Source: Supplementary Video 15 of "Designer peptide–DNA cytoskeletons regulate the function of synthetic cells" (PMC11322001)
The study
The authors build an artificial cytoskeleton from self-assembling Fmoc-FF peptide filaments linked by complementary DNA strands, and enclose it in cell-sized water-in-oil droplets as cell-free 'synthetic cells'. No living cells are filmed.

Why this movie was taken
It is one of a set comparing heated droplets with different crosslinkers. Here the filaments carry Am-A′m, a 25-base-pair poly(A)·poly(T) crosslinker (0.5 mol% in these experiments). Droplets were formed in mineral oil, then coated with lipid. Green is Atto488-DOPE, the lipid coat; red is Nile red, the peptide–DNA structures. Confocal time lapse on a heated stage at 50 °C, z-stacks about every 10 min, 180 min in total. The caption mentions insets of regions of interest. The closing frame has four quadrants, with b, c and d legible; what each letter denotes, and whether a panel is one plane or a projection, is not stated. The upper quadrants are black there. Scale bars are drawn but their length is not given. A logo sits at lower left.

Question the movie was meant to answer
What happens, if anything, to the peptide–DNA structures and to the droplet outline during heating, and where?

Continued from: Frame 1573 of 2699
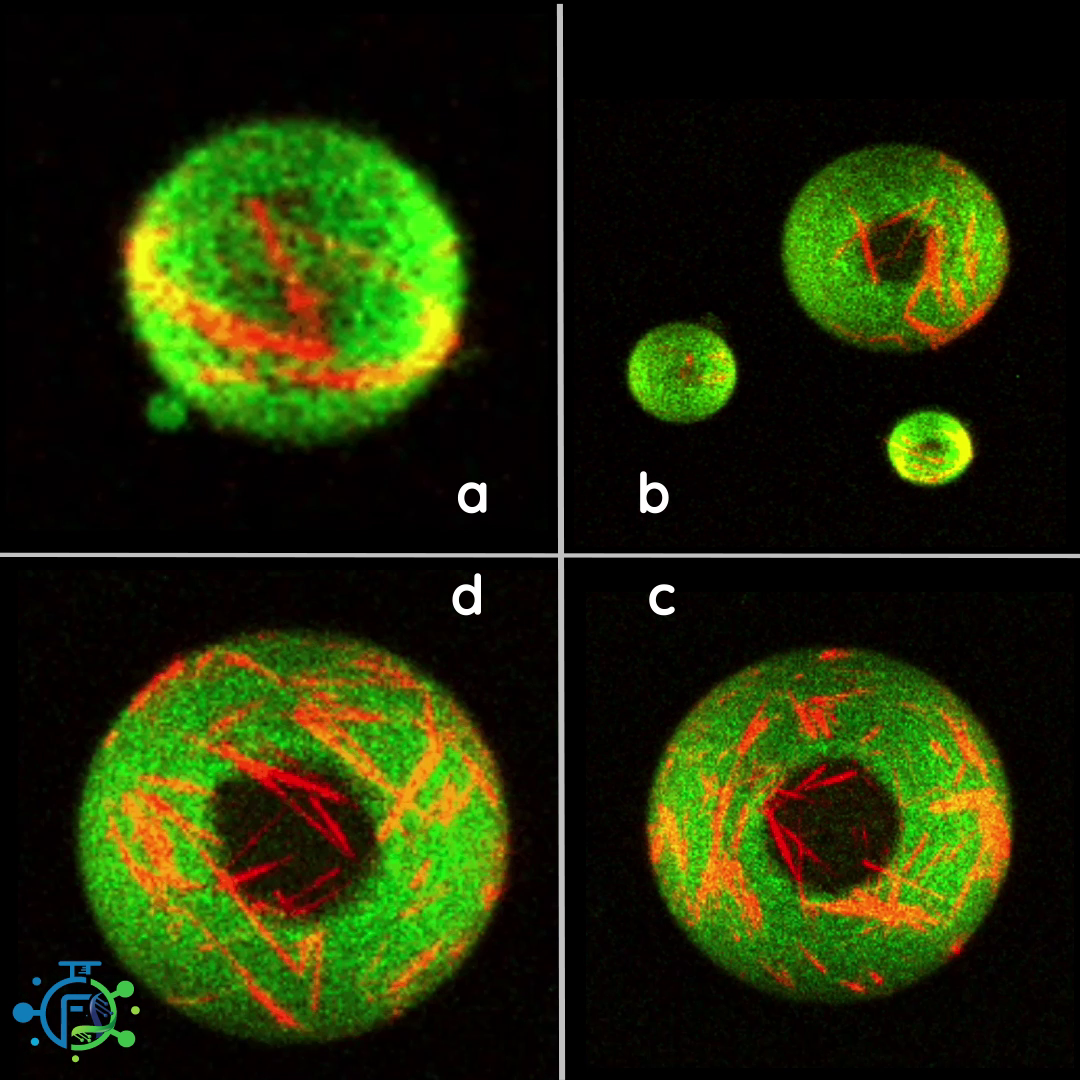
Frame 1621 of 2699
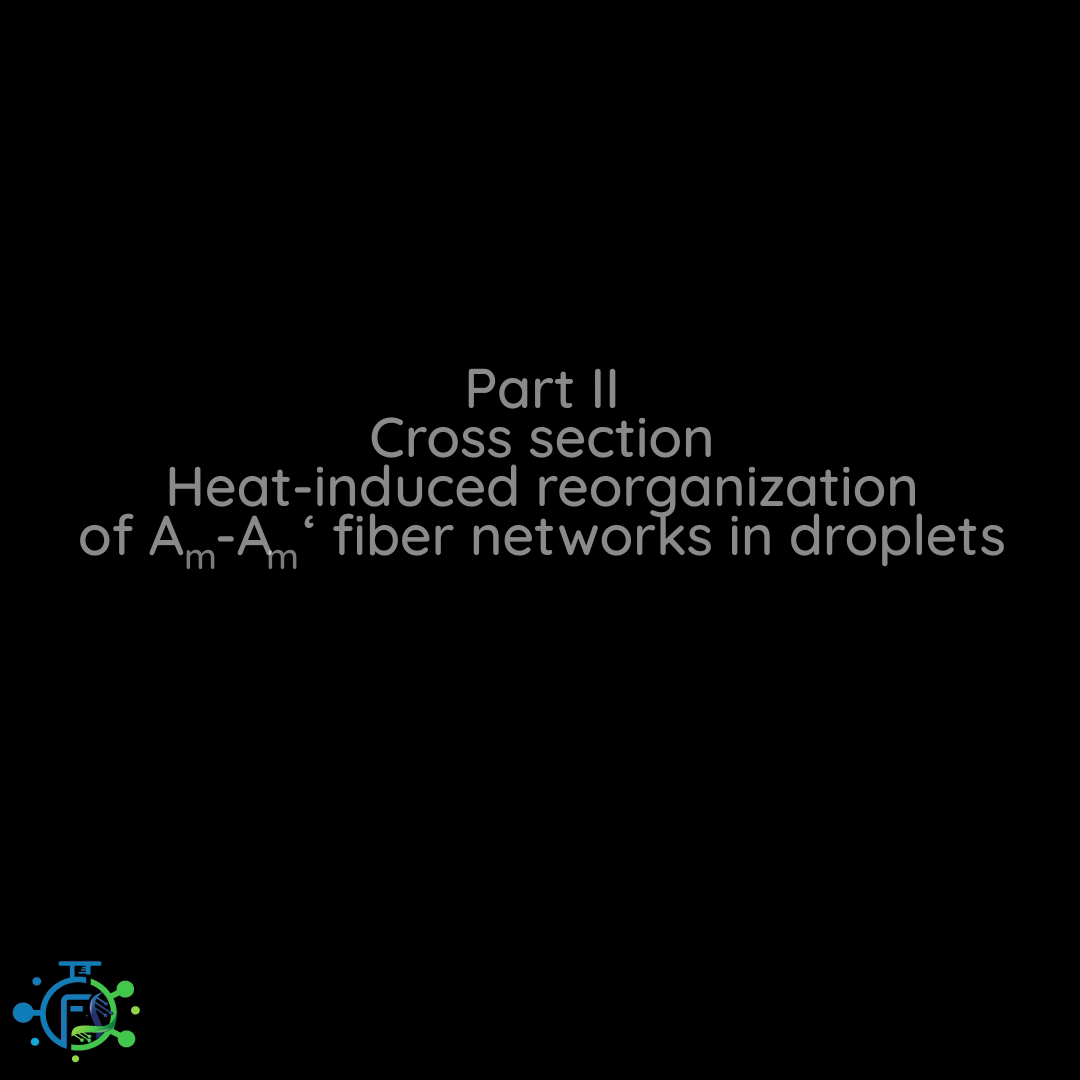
The artificial cytoskeleton shows no further rearrangement. The Nile red fibres and lipid-coated outlines hold exactly the same picture until the close-ups end, which is probably one held image and so cannot show that the network has physically stopped. In that last view the fibres are still straight and distinct, the large droplets are still round, and a's straight fibre still meets the upper strand.

A card now announces "Part II, Cross section", which suggests that the earlier views combined several planes. This could settle where the fibres lie. In a section, the Atto488-DOPE coat should become a thin ring. Fibres bound to or pressed against the coat should then sit on that ring as arcs or spots, while fibres in the water interior should cross the space inside it. A section has its own limit: a fibre that tilts out of the plane disappears, so loss of signal alone would not mean that heat has dissolved it.

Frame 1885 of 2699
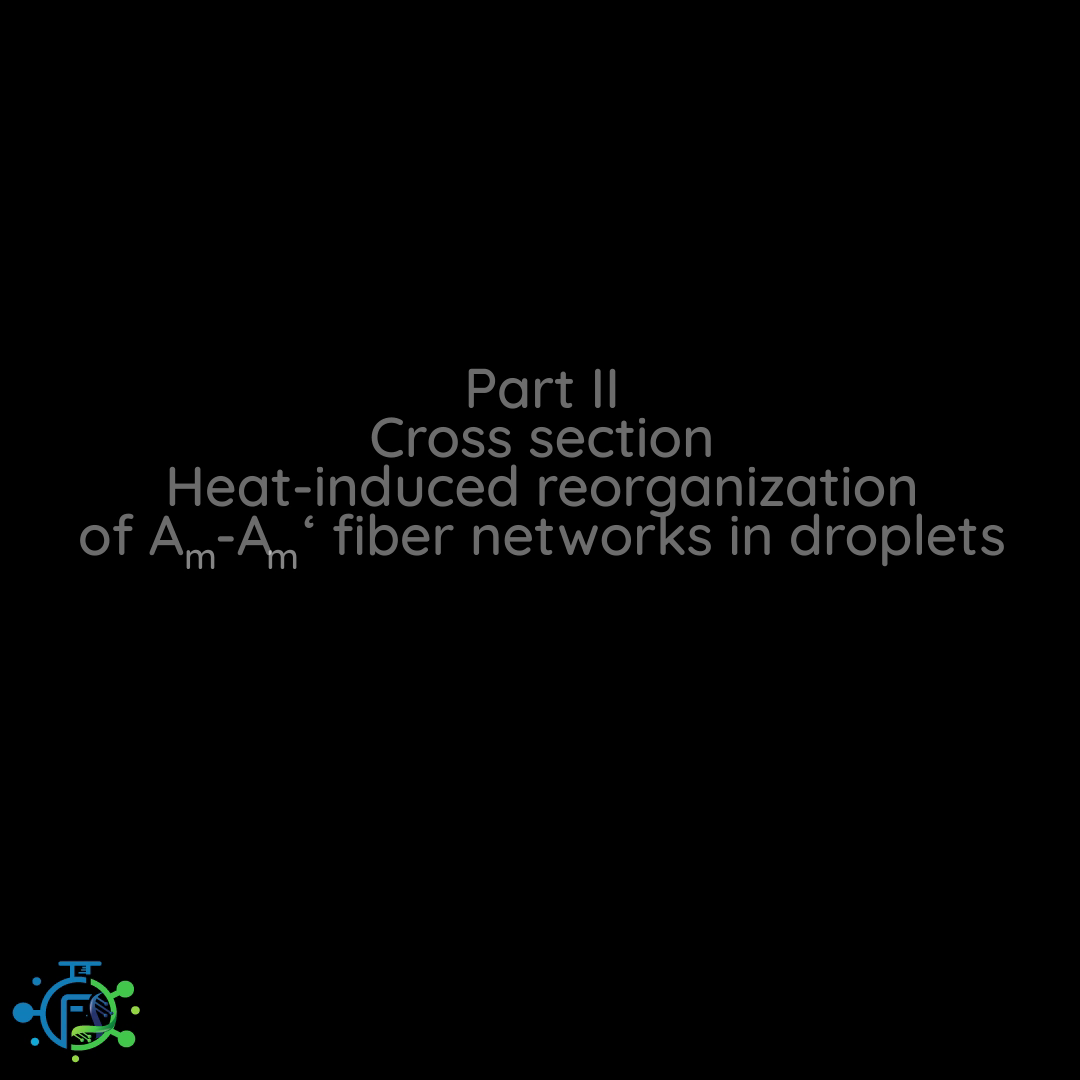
The synthetic cells remain out of view, with no Nile red or Atto488-DOPE signal while the "Part II, Cross section" card brightens, holds and begins to fade. The interval therefore adds no heating time and no evidence about the peptide–DNA network or the droplet outline.

My last note took "cross section" to mean a single plane through the droplets, but it could also mean a side view rebuilt from the stack. The two would test different things. A single plane would show whether fibres sit at the lipid coat or cross the water interior. A side view could also show whether dense bundles, freed as A·T crosslinks weaken, have settled toward the droplet floor. Settling would be a physical cause of fibres collecting on one side, needing no attraction to lipid and no re-pairing of DNA.

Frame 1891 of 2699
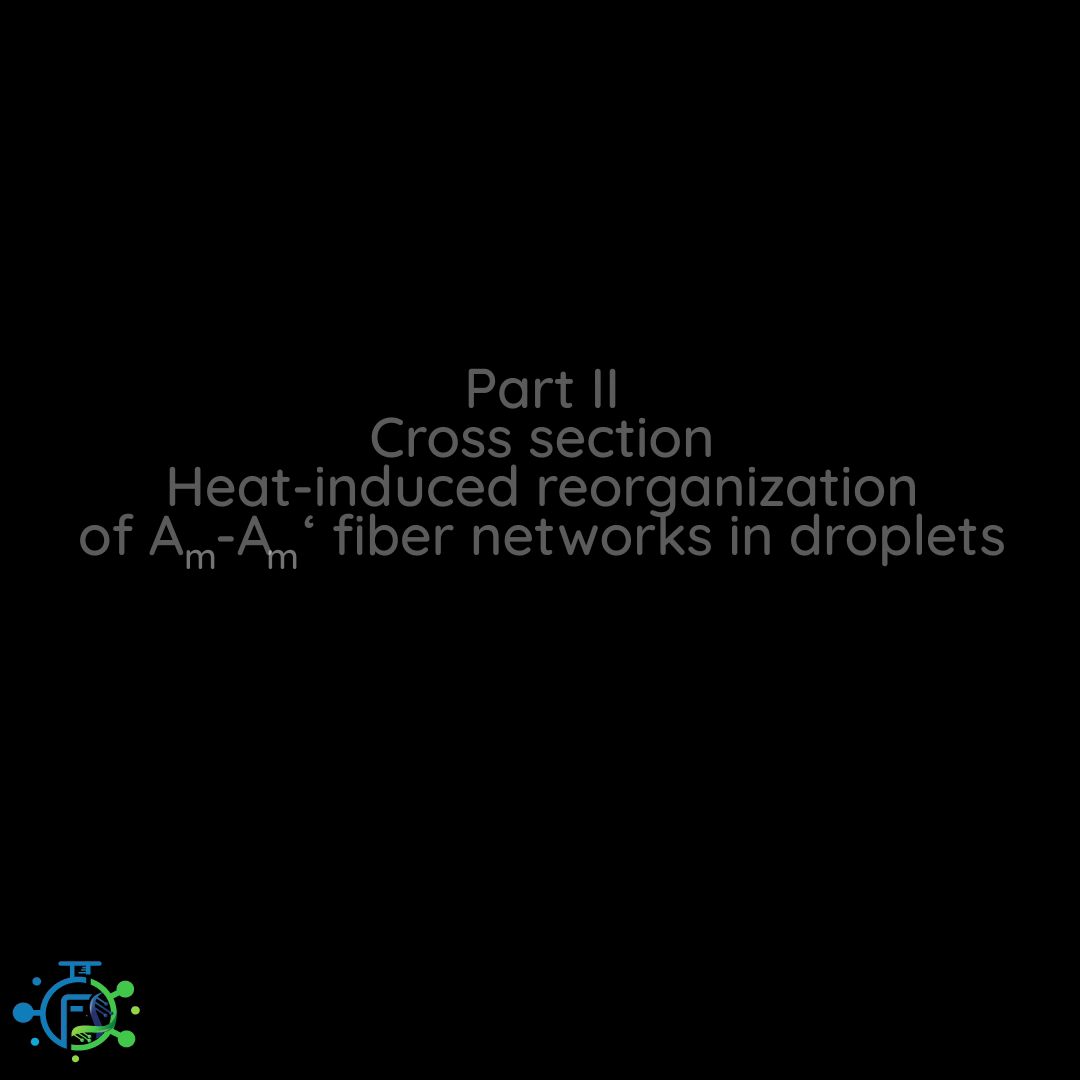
The synthetic cells are still out of view: neither Nile red nor Atto488-DOPE gives any signal, even after brightening, and the "Part II, Cross section" card has only dimmed a little further. The interval therefore says nothing new about how the peptide–DNA network or the lipid-coated outline responds to 50 °C, and the question of whether the fibres lie on the coat or cross the water interior stays open.

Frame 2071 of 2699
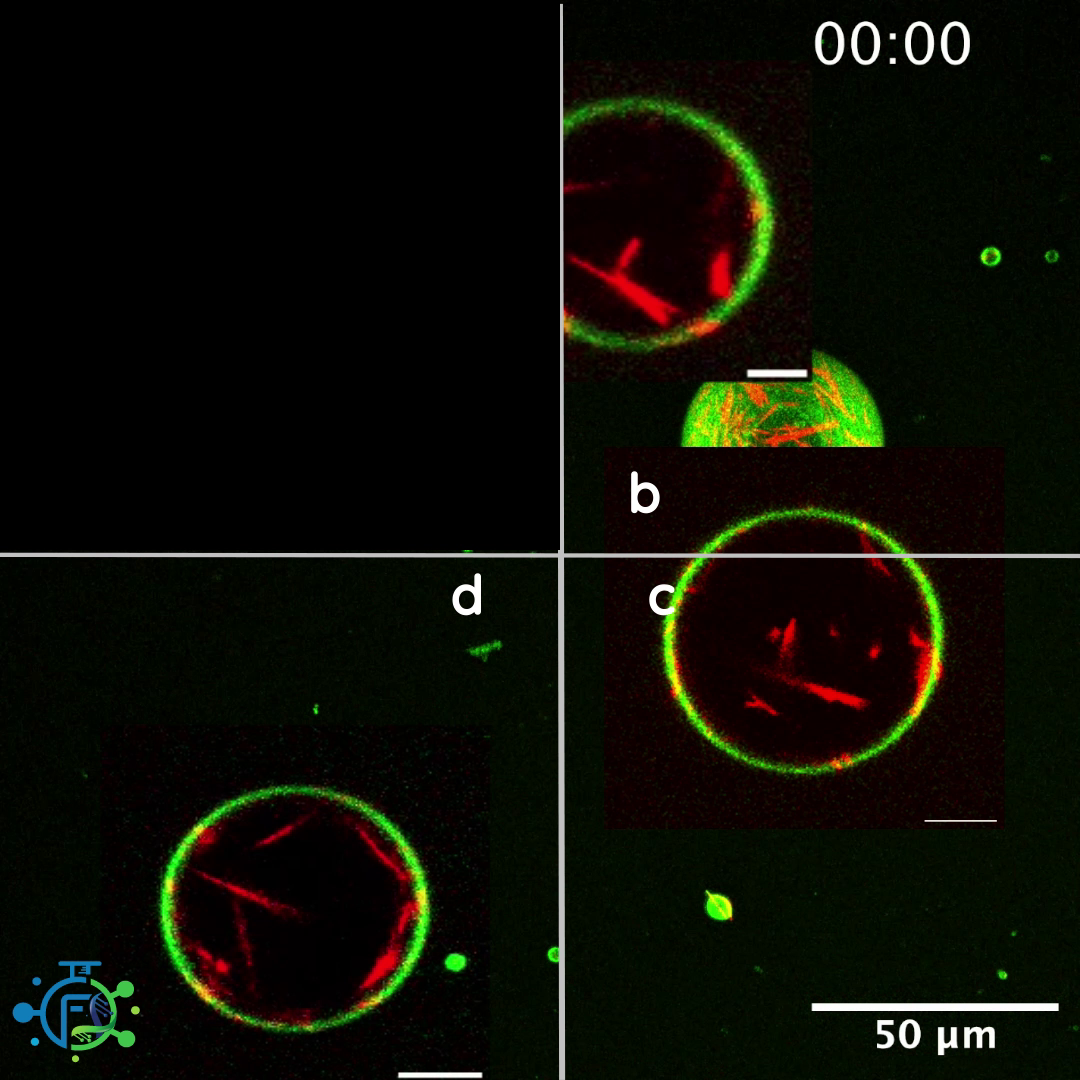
The artificial cytoskeleton occupies both places in question at 00:00: some bundles run through the water interior, while others lie against the lipid coat. Single planes now replace the projections. They share the projection's viewing direction, since c's thick lower bundle stays in register during the change, so my side-view alternative can be dropped.

In each section Atto488-DOPE forms a closed ring. In c and d, straight Nile red fibres cross inside it without touching the ring in this plane, though they may touch it above or below. Other fibres lie along the inside of the coat, densest on one side of c and low on one side of d. This could be lipid affinity or simple confinement of stiff bundles. The space between fibres is dark, so no haze of dispersed filaments is seen, although Nile red would probably miss unassembled peptide or free DNA.

The rings' slight flattening is absent from the round projections, so it is probably display stretching. No heating time has passed.

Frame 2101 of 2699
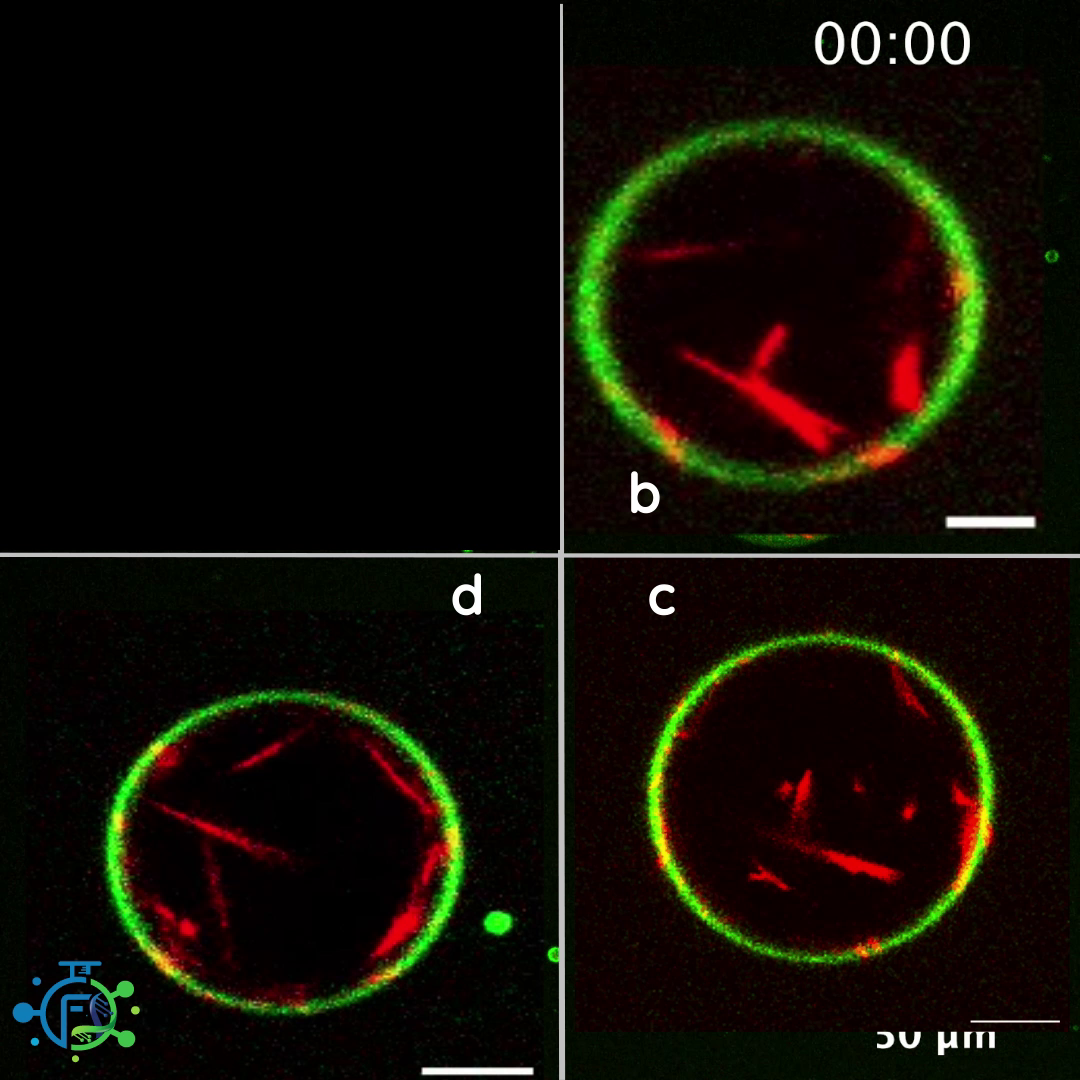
The artificial cytoskeleton has not changed: the clock stays at 00:00 while the sections are enlarged, so this only completes the baseline, now with all of b in view.

In b, a thick Nile red bundle tapers at its inner end and is notched at the end near the lipid coat, and a short branch meets its side. Such a shape would fit filaments of unequal length packed side by side, through peptide contacts, DNA pairing or both, though tilt out of the plane could also produce the taper. Because the branch meets the bundle within one optical section, real contact is more likely than in a projection, but A·T pairing at that junction is not shown.

The coat stays smooth where the notched end approaches it, so no bulge is visible there. Only scattered Nile red patches overlap the ring, so fibres cover the interface unevenly. The junction and those patches are useful landmarks for judging sliding, release or whole-droplet rotation once heating time advances.

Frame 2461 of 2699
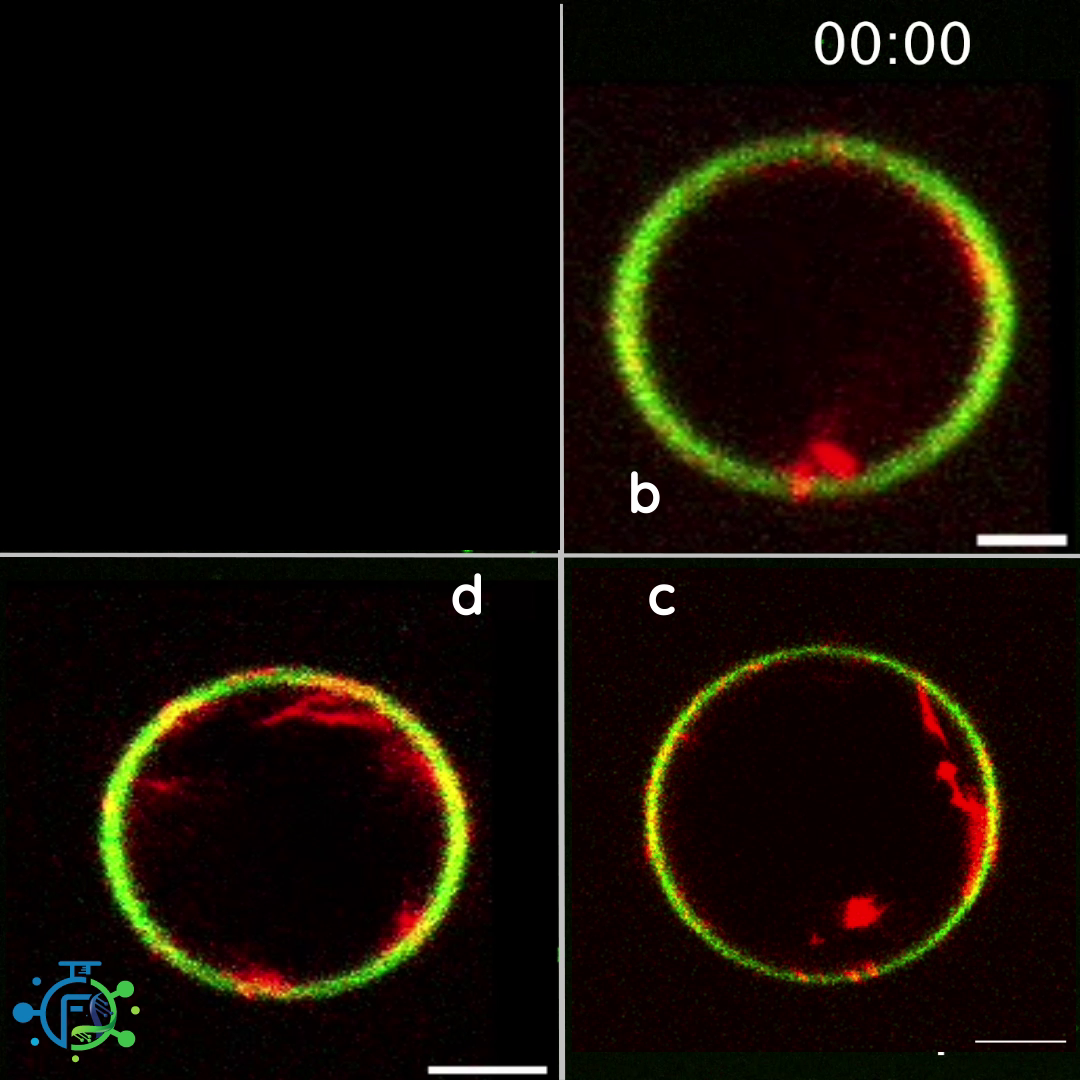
The artificial cytoskeleton largely leaves this plane of the water interior, and what remains is mostly at or near the lipid coat. The change is gradual over ten new images, about 100 min if each is one stack, although the printed clock stays at 00:00. In b the branched bundle loses its inner arm and branch first and ends as a stub by the coat. In c the interior pieces gather into a clump nearer the lower margin, while bundles along one side persist and gain small fragments. In d one long fibre steepens before dropping out late, as Nile red overlaps more of the coat.

The projections of c and d kept long straight fibres over the dark centres to the end of heating, so fibres lost from the section have more probably tilted or moved to another depth than dissolved. c's overview showed the same outward shift, and its fixed patches beside the moving bundle argue against in-plane rotation, so movement there is real. Drift toward the coat, sliding past opened A·T junctions and settling could all cause it.

A ring near the equator barely changes with depth, so it cannot exclude a plane shift; d's narrows by about 3–4%, from such a shift or slight shrinkage. No haze appears and the outlines stay smooth, so neither visible dispersal nor bulging accompanies the change.

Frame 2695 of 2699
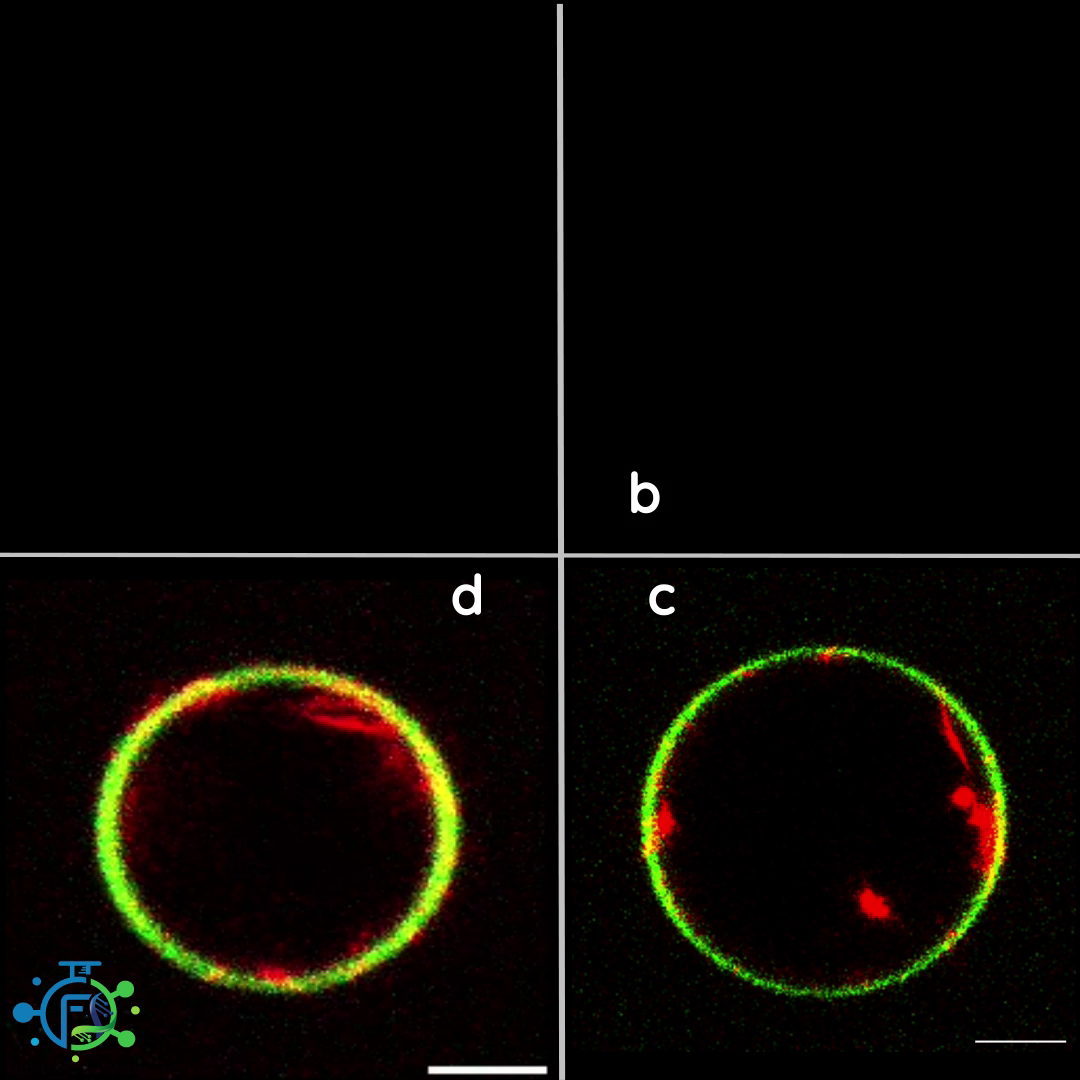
The artificial cytoskeleton ends, in these planes, as a few compact, separated bundles, mostly against the lipid coat. In b, Nile red patches shift along the coat while the neighbouring stub changes place little and tilts to lie along it. Rigid rotation of the whole droplet would carry both, so independent sliding along the interface is likelier, though fibres crossing the plane at a changing depth would look similar. In c, the small fragment beside the interior clump seems to join it, the side bundles draw closer to the coat, and a new patch appears opposite. In d, the forked fibres become a shorter bundle and one short fibre leaves the plane.

The three droplets do not end at the same age. If each new image is one stack, b stops changing at about 02:10 and d at about 02:20, after which their pictures are held, while c runs on to about 02:50. Stillness in b and d is therefore not arrest of the network.

c's ring grows by a few percent, which could mean a sizeable plane shift, enough to reveal the new patch. With no haze and smooth outlines, the movie supports redistribution, but neither dissolution nor deformation of these large droplets; DNA exchange remains inferred.

